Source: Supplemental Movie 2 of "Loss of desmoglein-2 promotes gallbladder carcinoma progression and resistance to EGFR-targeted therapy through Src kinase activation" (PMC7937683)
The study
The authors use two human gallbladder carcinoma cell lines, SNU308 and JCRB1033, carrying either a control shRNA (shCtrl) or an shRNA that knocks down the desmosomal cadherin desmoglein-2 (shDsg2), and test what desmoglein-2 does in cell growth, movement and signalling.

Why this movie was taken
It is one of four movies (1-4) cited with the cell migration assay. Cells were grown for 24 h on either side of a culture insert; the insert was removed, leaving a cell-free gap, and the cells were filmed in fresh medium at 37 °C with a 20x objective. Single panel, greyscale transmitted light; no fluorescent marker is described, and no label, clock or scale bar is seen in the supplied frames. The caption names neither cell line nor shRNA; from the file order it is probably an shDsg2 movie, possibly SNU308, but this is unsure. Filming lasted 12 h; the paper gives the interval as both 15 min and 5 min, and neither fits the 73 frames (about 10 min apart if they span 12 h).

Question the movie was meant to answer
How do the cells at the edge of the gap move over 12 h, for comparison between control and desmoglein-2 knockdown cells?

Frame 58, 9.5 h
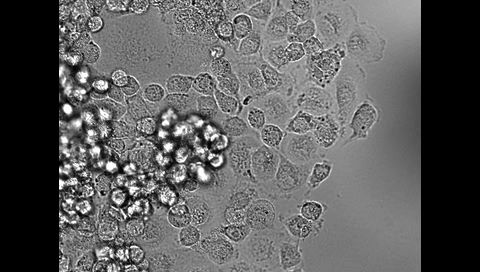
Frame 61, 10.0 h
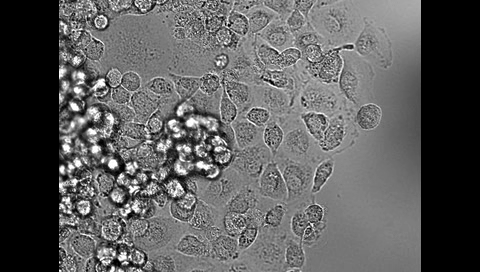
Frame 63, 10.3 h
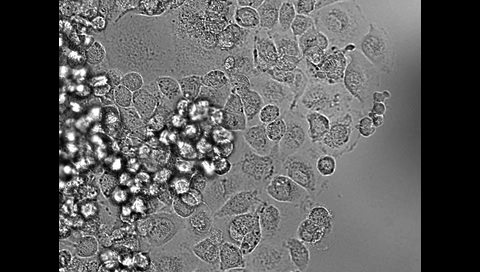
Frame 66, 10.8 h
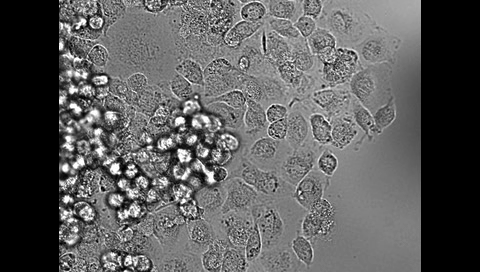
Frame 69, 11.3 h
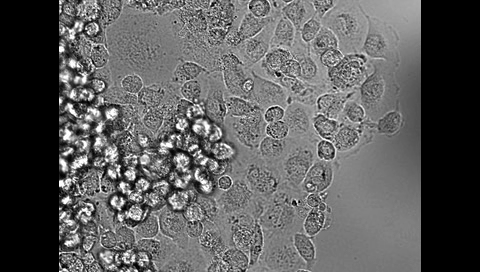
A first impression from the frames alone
A margin cell divides through extreme whole-cell blebbing and both daughters survive. Seen: the tailed oval cell becomes a smooth pale sphere by 9.8 h, turns into a string of large unequal lobes at 10.3 h, and gives two spread cells by 10.7-10.8 h. Known: dividing cells usually show small polar blebs. Here nearly the whole body is lobed, and one frame alone would be scored as apoptosis. Similar but less certain sequences occur behind the front at 4.2-4.8 h and near the lower margin at 9.5-10.0 h, while a division at 6.8-7.0 h is calm. Inference: the mitotic cortex is weak or over-tensed in some cells, perhaps where neighbours or substrate hold them little. A link to desmoglein-2 is only a guess.

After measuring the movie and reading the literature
A dividing cancer cell bubbles violently, yet survives
A gallbladder cancer cell briefly turns into a string of big bubbles that looks like death while it divides, then becomes two intact cells, and the same happened in 5 of 6 divisions scored in the control movie, so loss of desmoglein-2 is not needed for it.

What cannot be tested comes first: there is no chromatin, cortex or caspase marker, one field per genotype, and scoring was by eye and unblinded. Stage, mechanism and any rate difference between genotypes are therefore untested.

The event itself is clear. A cell at the moving front of the main movie pulls in its tail, is a smooth sphere for three frames (60-62), and at frame 63 is a compact lower lobe with a chain of unequal lobes above it, about twice as long as the sphere was wide. One frame later it is a lobed clump; by frame 66 it is two cells with processes, which move apart on a thin strand. It is isolated against clear background, so parentage is not in doubt. The products spread and move for about 50-70 min, which argues strongly against apoptosis. One frame alone could be scored as death. The lobing is read by eye: outline measurements failed in nearly every frame.

The first reader's cortical explanation, weak or over-tensed, is reasonable but untested. The margin idea is also untested, because only cells near the front could be scored.

The comparison across movies answers one question. Fig 2D end frames, matched by eye, show that Movie 2 is JCRB1033 knockdown and Movie 1 is JCRB1033 control. In the control, 5 of 6 scored divisions are lobed, at frames 46-51, 48-52, 50-54, 56-61 and 70-73; the last ends with the movie, so survival there is not followed. The sixth splits into two smooth balls at frame 44, then roughens briefly. In the knockdown, 1 clear and 3 probable of 5 scored divisions are lobed. Knockdown is thus not required. The counts do not show equal rates. The SNU308 knockdown movie has one or two probable cases; its control was only sampled and shows none. An automatic detector gave more raw hits in knockdown (348 against 218), but missed the known event among its top candidates and was discarded.

The passages of the source paper that were read do not discuss division shape. The nearest opened paper, PMC4444126, reports strong blebbing at metaphase exit under electric fields, with some divisions completed and milder blebbing in sham controls. PMC8065111 reports small polar blebs in control HeLa anaphase and more after DIAPH1 loss. What remains new is the occurrence of large, survived lobing in JCRB1033 cells.

Verdict: a real event and a strong example of a known behaviour. Its practical lesson is modest: single frames of lobed cells in these two fields should not be scored as apoptosis.

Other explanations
Apoptosis: fits one frame, but both products spread and move for about 50-70 min; no caspase test. About 0.03.
Two touching interphase cells: frames 60-62 show one isolated sphere. Under 0.02.
Desmoglein-2/Src effect on rate or size: the counts, 5 of 6 in control and 4 of 5 (only 1 clear) in knockdown, do not suggest it, but are too few to exclude it. About 0.2 for some contribution.
Margin or weak-adhesion effect: cannot tell. All scored cells lie near the front; two probable main-movie cases sit behind it; the interior cannot be scored.
Phototoxicity, culture stress or shRNA vector: would affect both genotypes; no untransduced or unfilmed cells to test it. About 0.25 as a contributor.
Incomplete abscission: the thin strand to frame 71 leaves this open; no fusion is seen by then.

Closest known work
Nearest opened: PMC4444126 (passages). Electric fields cause uncontrolled blebbing at metaphase exit; a small number of those cells divide into daughters, and sham-treated cells also bleb, at lower rates and with faster recovery. It cites violent blebbing after loss of ECT2, anillin or septins. Same: strong blebbing at mitotic exit, sometimes followed by division, and some in untreated cells. Differs: cell lines, and a treatment that often makes division fail.
PMC8065111 (passages): control HeLa cells show small dynamic blebs mainly at anaphase poles; DIAPH1 depletion increases them. Same stage; here the lobes look much larger, but size was not compared by measurement.
PMC8490981 (abstract; opened for 'bleb', no match): polar actomyosin loss at mitotic exit, a possible basis.
PMC12191188 (opened for 'bleb', no match): cytokinesis in suspension.
PMC6070948 and PMC9577410 (abstracts only): desmoglein-2 tension, cortical tension and desmosomes; not about division blebbing.
Left as new: only the occurrence of large, survived lobing in JCRB1033 control-shRNA and knockdown cells.

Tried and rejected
Transient-texture detector on Movies 1 and 2: the known event at frame 63 was not in its listed top 45, so it failed its positive control. Its raw counts, 348 for Movie 2 and 218 for Movie 1, run opposite to 'no more in knockdown', but cannot be read as divisions and are not used.
Outline segmentation: merges with lamellae in nearly all frames. The frame 63 solidity of 0.66 is contaminated, and in frames 58, 60 and 61, where the cell is not lobed, the same outline gives only 0.80-0.85; so lobing is a reading by eye and is not supported by a measurement.
Front-edge trace: follows other rows and runs to the image border; no claim that this division advanced the front.
Literature: eight searches; none returned mitotic blebbing in gallbladder carcinoma or JCRB1033.

